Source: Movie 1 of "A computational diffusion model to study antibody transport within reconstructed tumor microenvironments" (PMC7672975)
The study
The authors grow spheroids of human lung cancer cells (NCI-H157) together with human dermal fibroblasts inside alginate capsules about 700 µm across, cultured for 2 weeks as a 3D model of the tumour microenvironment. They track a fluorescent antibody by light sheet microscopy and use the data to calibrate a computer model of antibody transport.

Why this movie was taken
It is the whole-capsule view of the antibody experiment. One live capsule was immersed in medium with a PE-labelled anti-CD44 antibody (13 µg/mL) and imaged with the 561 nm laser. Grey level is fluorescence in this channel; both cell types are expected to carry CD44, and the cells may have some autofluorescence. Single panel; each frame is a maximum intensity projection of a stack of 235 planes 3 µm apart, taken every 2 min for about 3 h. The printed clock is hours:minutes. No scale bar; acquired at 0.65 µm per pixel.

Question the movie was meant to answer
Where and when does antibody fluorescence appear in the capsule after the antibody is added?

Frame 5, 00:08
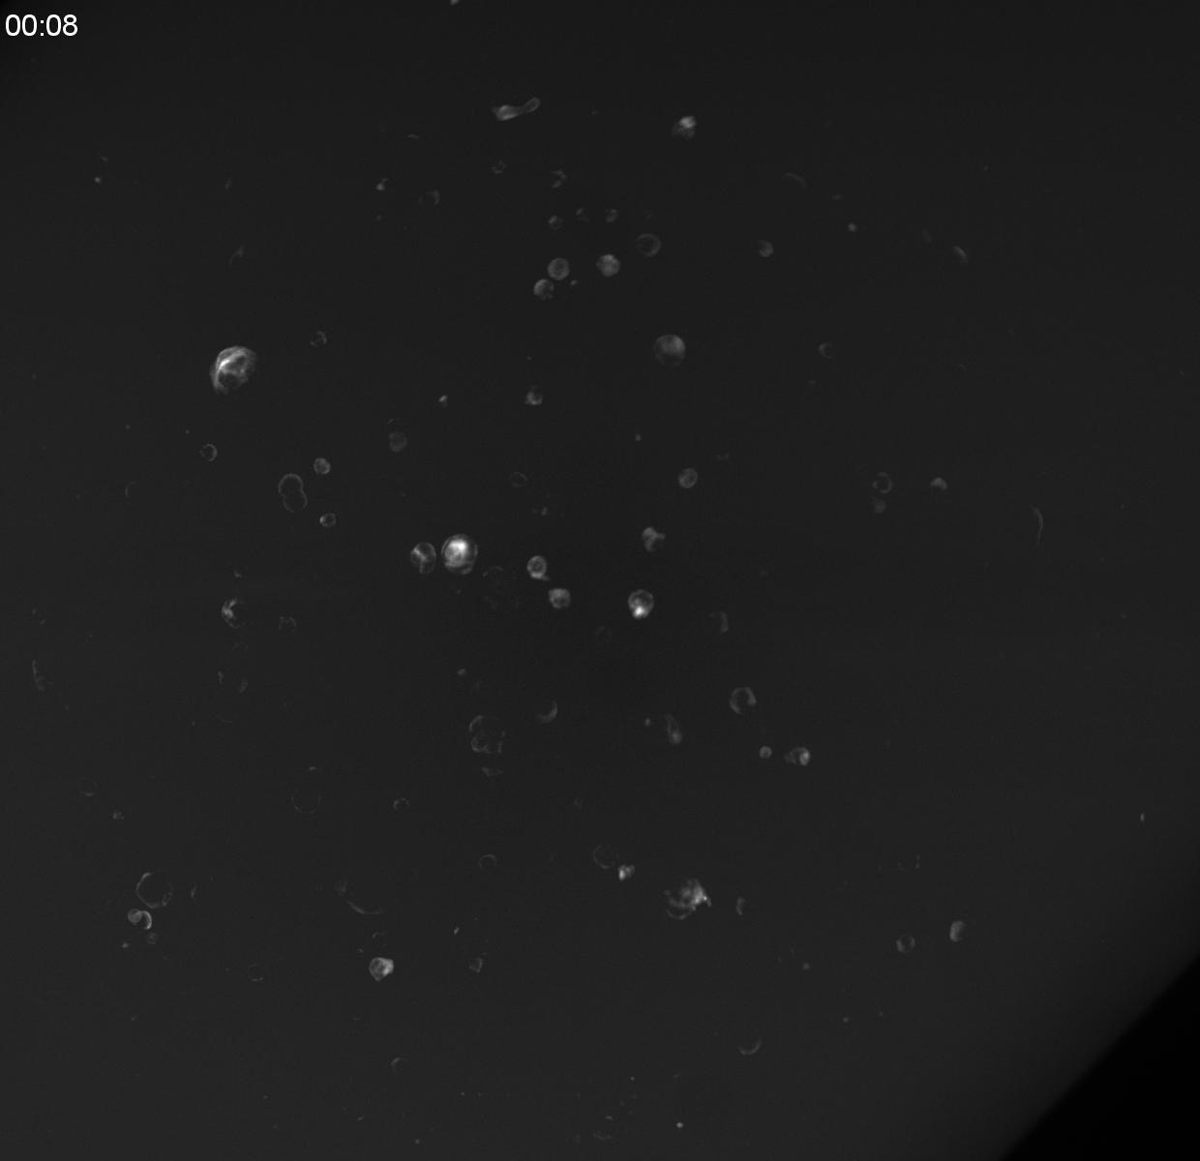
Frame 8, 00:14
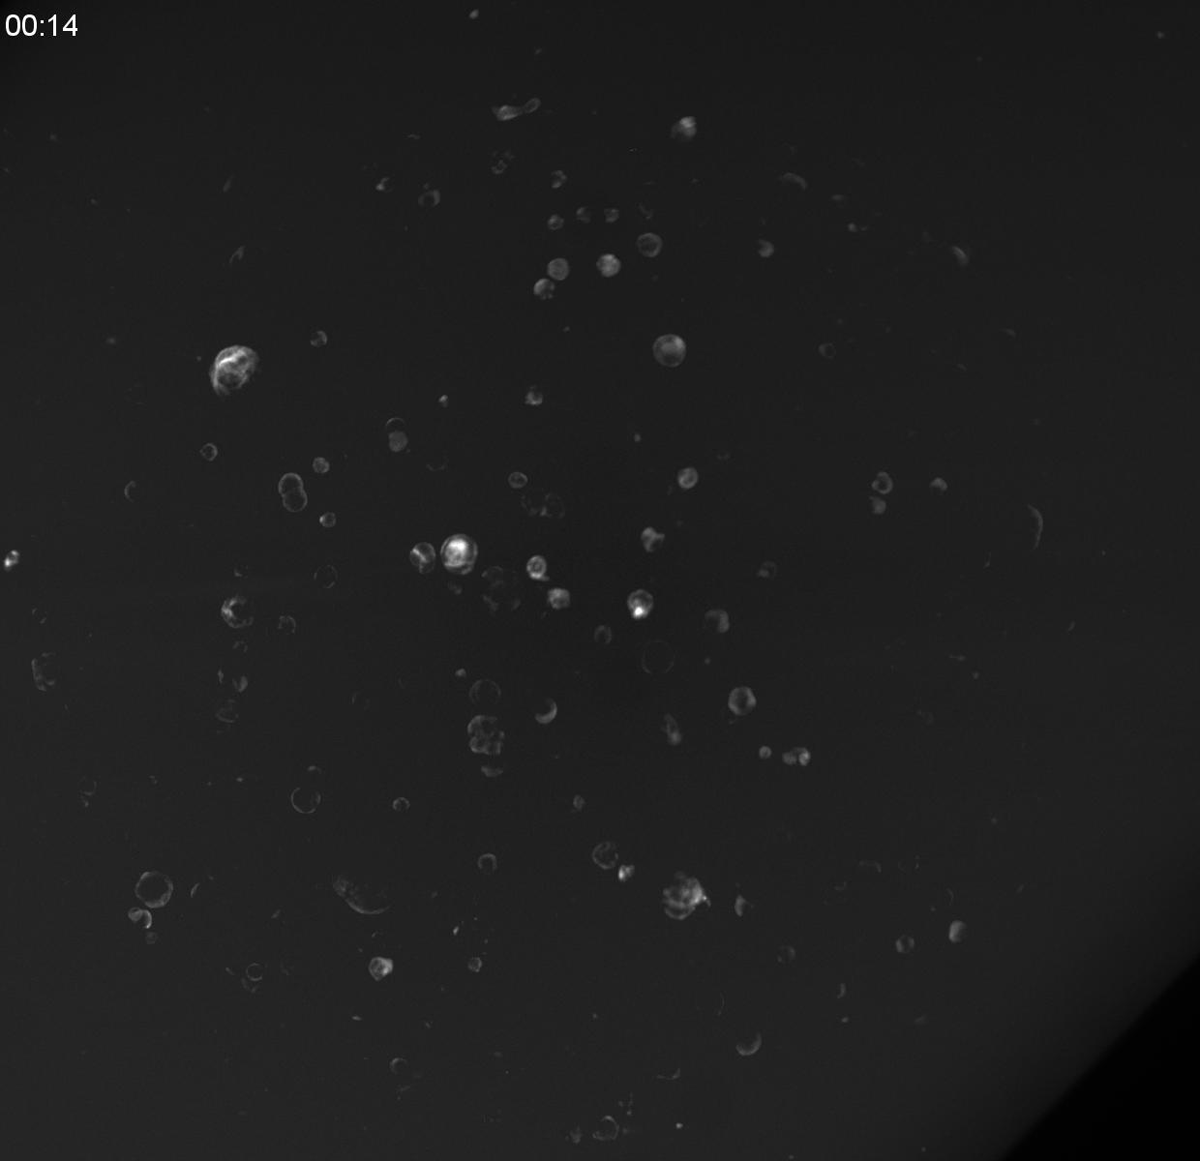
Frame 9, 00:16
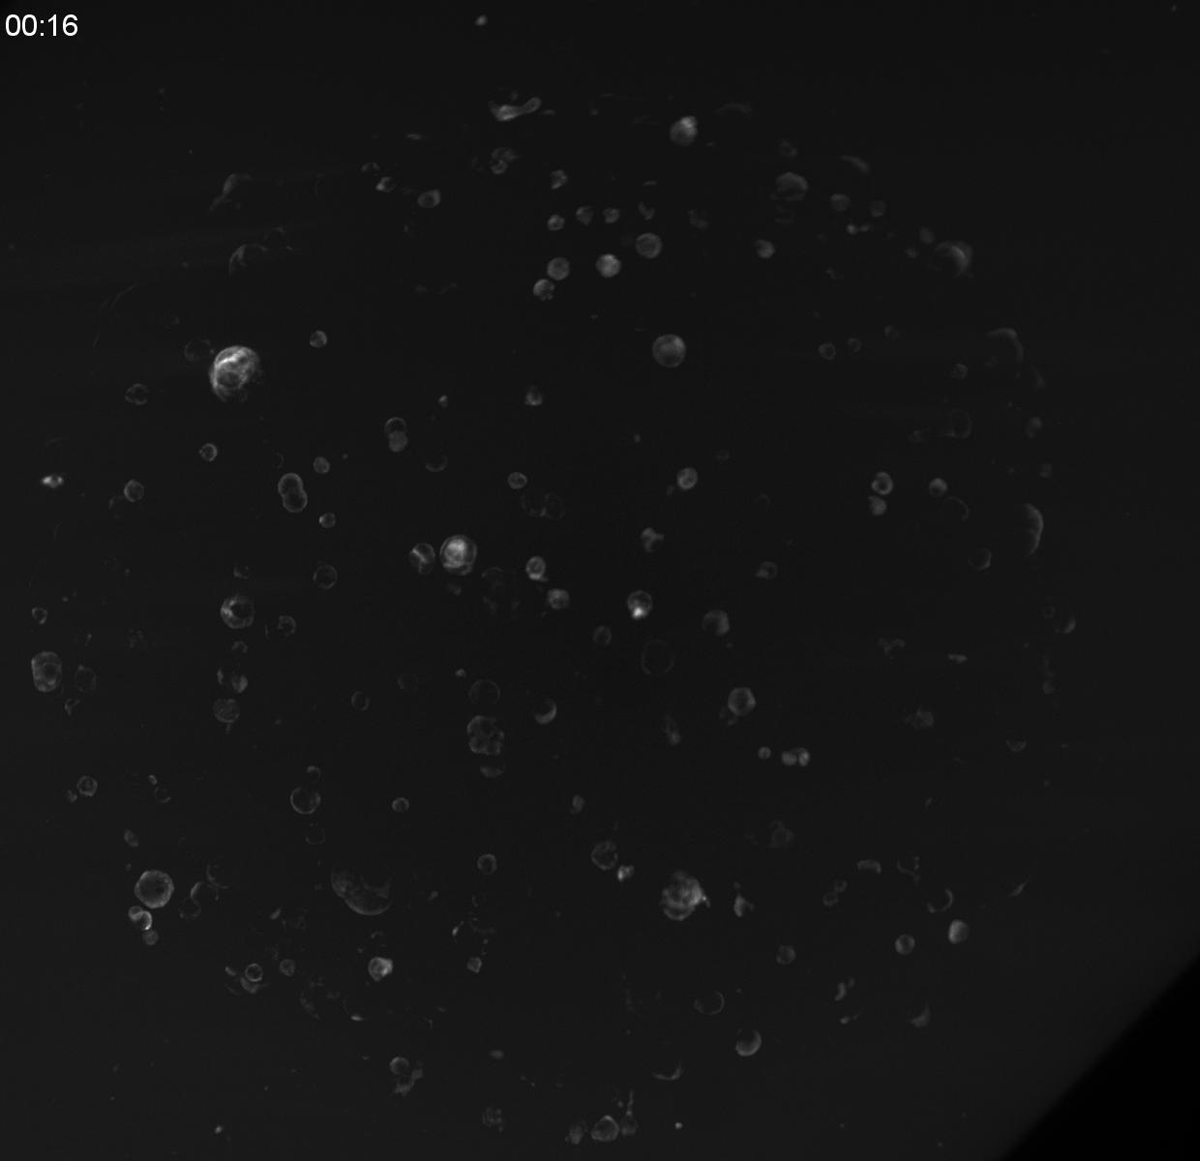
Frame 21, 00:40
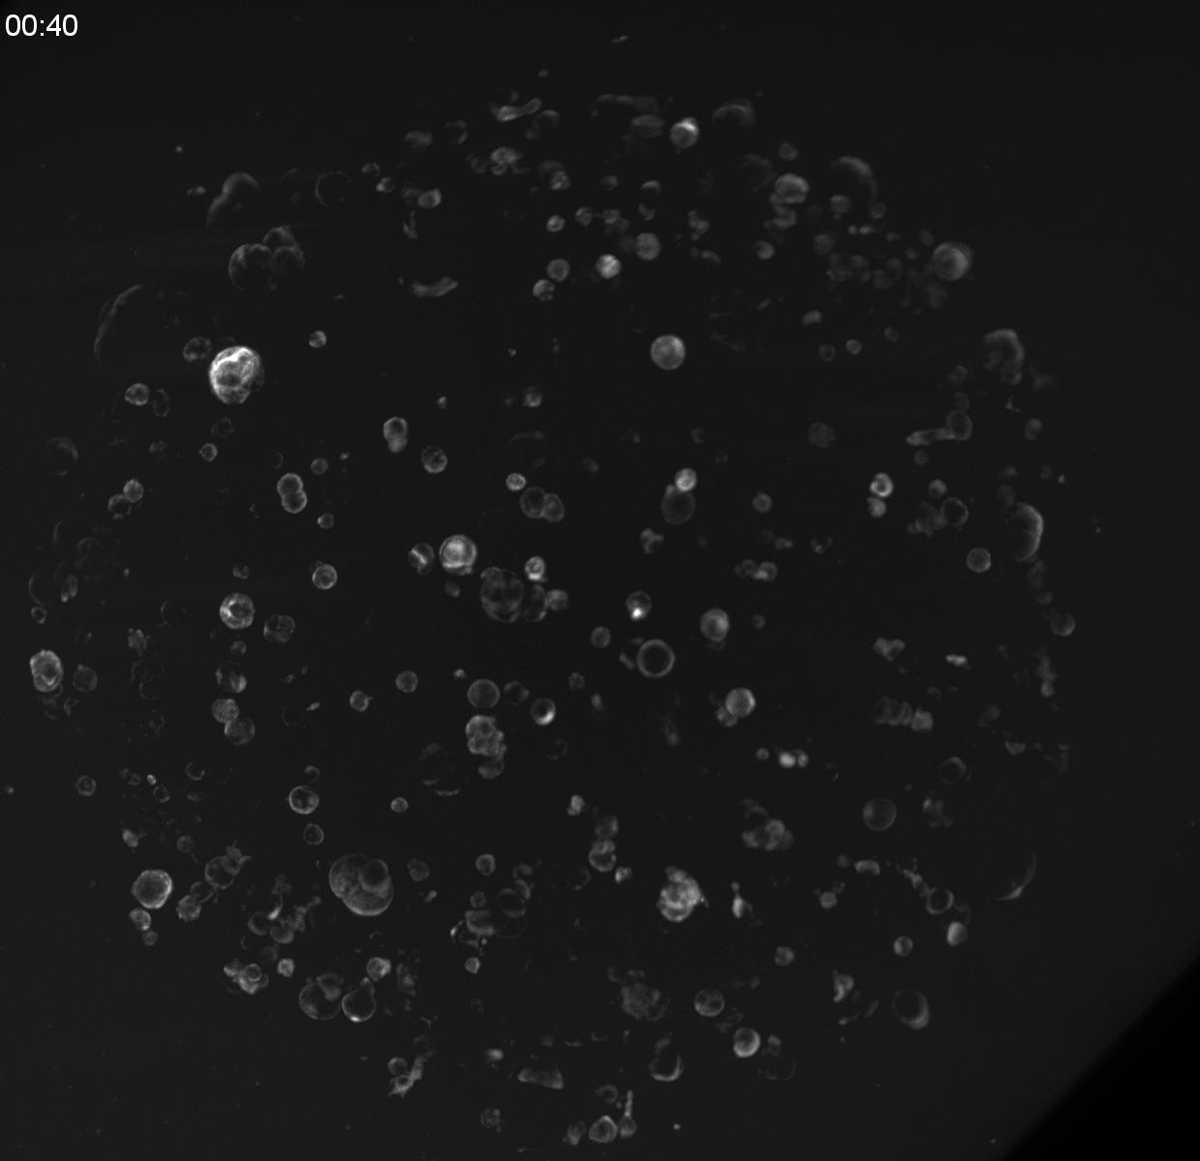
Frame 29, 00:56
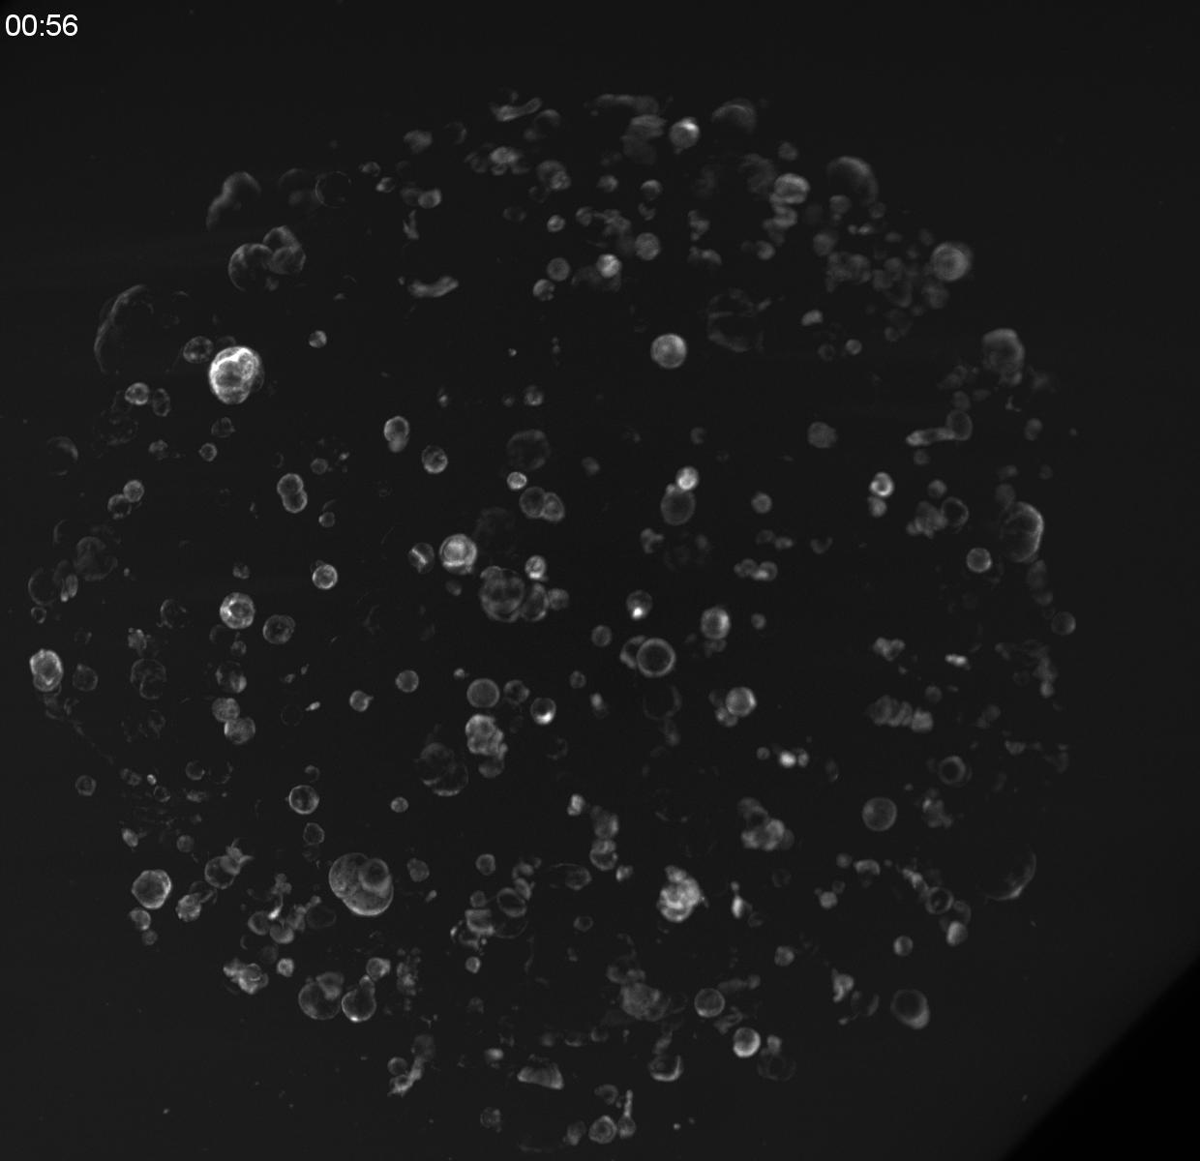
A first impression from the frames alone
A crescent becomes a compact bright cap and then fades, leaving a dim rim. Seen: the cell has a crescent on one side at 00:08 to 00:16. The label becomes a bright spot on the lower side by about 00:34 to 01:20. The spot then shrinks and dims, leaving a thin rim with a small remnant by 02:58, while nearby clusters continue to gain. Delivery delay predicts that a crescent closes into an even ring. Established knowledge: bivalent antibodies can crosslink surface receptors into patches or caps that are internalised or shed. Inference: this could be antibody-driven CD44 capping in part of the culture, which would make the antibody alter its own target and break a static-receptor model. Rotation of an unevenly labelled cell is an alternative.

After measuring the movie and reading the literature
Antibody label gathers into a cap on one cell
On one cell near the middle of the capsule, the antibody label goes from a wide crescent to a compact bright cap that later looks smaller; the movie cannot tell whether the label was pulled together or an uneven cell slowly turned.

First, what is missing. Nothing here tests cause: no single-armed antibody, isotype, cold or drug control exists, and only a projection of the 3D data is available. Rotation models fit parts of the sequence. So the capping story remains open.

What is seen is clear in one tracked cell. Antibody first marks a broad crescent, as expected if it arrives from one side. Delivery alone should close the crescent into a ring. Instead the bright arc narrows from about 147 degrees around 0:20 to 87 degrees around 1:08. One end of the crescent dims, 95 to 60 grey levels, while the spot brightens from 100 to 232 (35) and the whole cell gains label. Drift, the display step and clipping do not explain this (4, 8, 18).

The later half of the first reader's account needs correcting. The spot shrinks from about 80 to 37 pixels but stays bright, and the rim ends brighter, not dimmer (8). Whole-cell signal falls only 11-17% (18, 34), and plateaus are common: 29% of 35 round cells end below their one-hour value (10). A fixed round cap on a tilting sphere reproduces this late change without any loss (34). A fixed elongated patch seen first from the side and then end-on spans a similar range to the early narrowing as well (37). Against simple turning, the dim side stays put while the bright side shifts (35), but turning in three dimensions is not excluded.

Does it recur? A first automatic screen passed 0 of 35 and missed the target (37). A second, adjusted afterwards, passes 6 of 35 including the target, which only just qualifies (39). One other cell is convincing by eye, another barely changes, and three of the six later lose more than 15% of their peak. This suggests a minority behaviour but is no frequency. The central-plane movie lacks this cell (7).

The paper reports rising fluorescence from the edge inward and averages over clusters; I found nothing on caps in its text, five of six figures, or the supplement's text and two viewed pages (11, 12, 13, 14, 19, 20, 32, 33, 38, 40, 41). The nearest work caps CD44 on B cells with a secondary antibody (22, 36). Suspended tumour cells also carry CD44 at a pole without any antibody (21), and this clone is reported to cause shedding (27).

My reading: gathering in the first hour about 0.45, a pre-existing patch on a turning cell about 0.4, antibody as the driver about 0.25. Antigen loss is not shown. The existing 3D stack could separate gathering from turning; a single-armed antibody or cold control would test cause.

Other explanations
1. Uneven CD44-rich pole or patch already present, plus slow 3D turning: about 0.4. For: both rotation models (34, 37); one cell has a compact spot in its earliest crop at 0:18 (26) and 5 of 35 cells were already narrow (<=100 deg) when first measurable (37); suspended tumour cells carry CD44 poles without antibody (PMC5830403, 21). Against: steady dim side (35), mid-movie peak radius.
2. Delivery from the outer side alone: about 0.05. Likely explains the first crescent; predicts an even ring and no fall in the first-labelled arm (35).
3. Internalisation or shedding as an addition: about 0.15. For: cap signal halves while other signal rises (34), total falls 11-17% (18, 34), IM7 is reported to cause shedding (27). Against: small loss, tilt suffices (34), PE bleaching unmeasured.
4. Display, drift or focus artefact: <0.05. Neighbours differ in the same frames, drift is shared (18); clipping affects the middle frames (8).
5. Motile rear pole or dying cell: about 0.1, overlaps 1. Late eccentricity 0.5-0.6 (18); no second marker.

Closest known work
Nearest: PMC5732150 (opened): anti-CD44 NIM-R8 with anti-rat secondary at 37 C for 60 min caps CD44 on activated mouse B cells, actin dependent. Same: CD44, antibody, about an hour. Differs: lymphocytes, secondary crosslinker, fixed cells. Left as new, if real: gathering of a directly labelled anti-CD44 IgG without secondary, live, on a cell in a 3D tumour co-culture.
PMC5830403 (opened, 21, 31): CD44, ezrin and F-actin at one pole of suspended tumour cells, also patient cells, without crosslinking; same look, opposite cause; the main rival.
PMC1950497 (opened, 23): IgG on infected HEp-2 cells gives rim, patches, caps at 20 min, weaker rim at 30 min; different antigen.
PMC7113258 (opened, 27): states that IM7 causes shedding of the CD44 outer domain; macrophages, no caps.
Searches 24, 28, 29, 30 gave no live 3D tumour capsule example in their top hits.

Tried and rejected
A check viewed a different lobed cluster; its neighbour was kept as a comparison. A check tables for cells two and three are off-centre and not used. The first screen (37) failed its positive control, so its 0 of 35 is not taken as absence; the second (39) was tuned after that, so its 6 of 35 is not taken as a frequency. Late shrinking as antigen loss: rejected after the tilt model (34). My earlier argument that rotation fails for the early phase: weakened by the elongated-patch model (37). Plateau as special to this cell: rejected, 29% of 35 end below their 1 h value (10). Display step, drift and clipping checked (4, 8, 18). The cell is not in the central-plane movie (7).

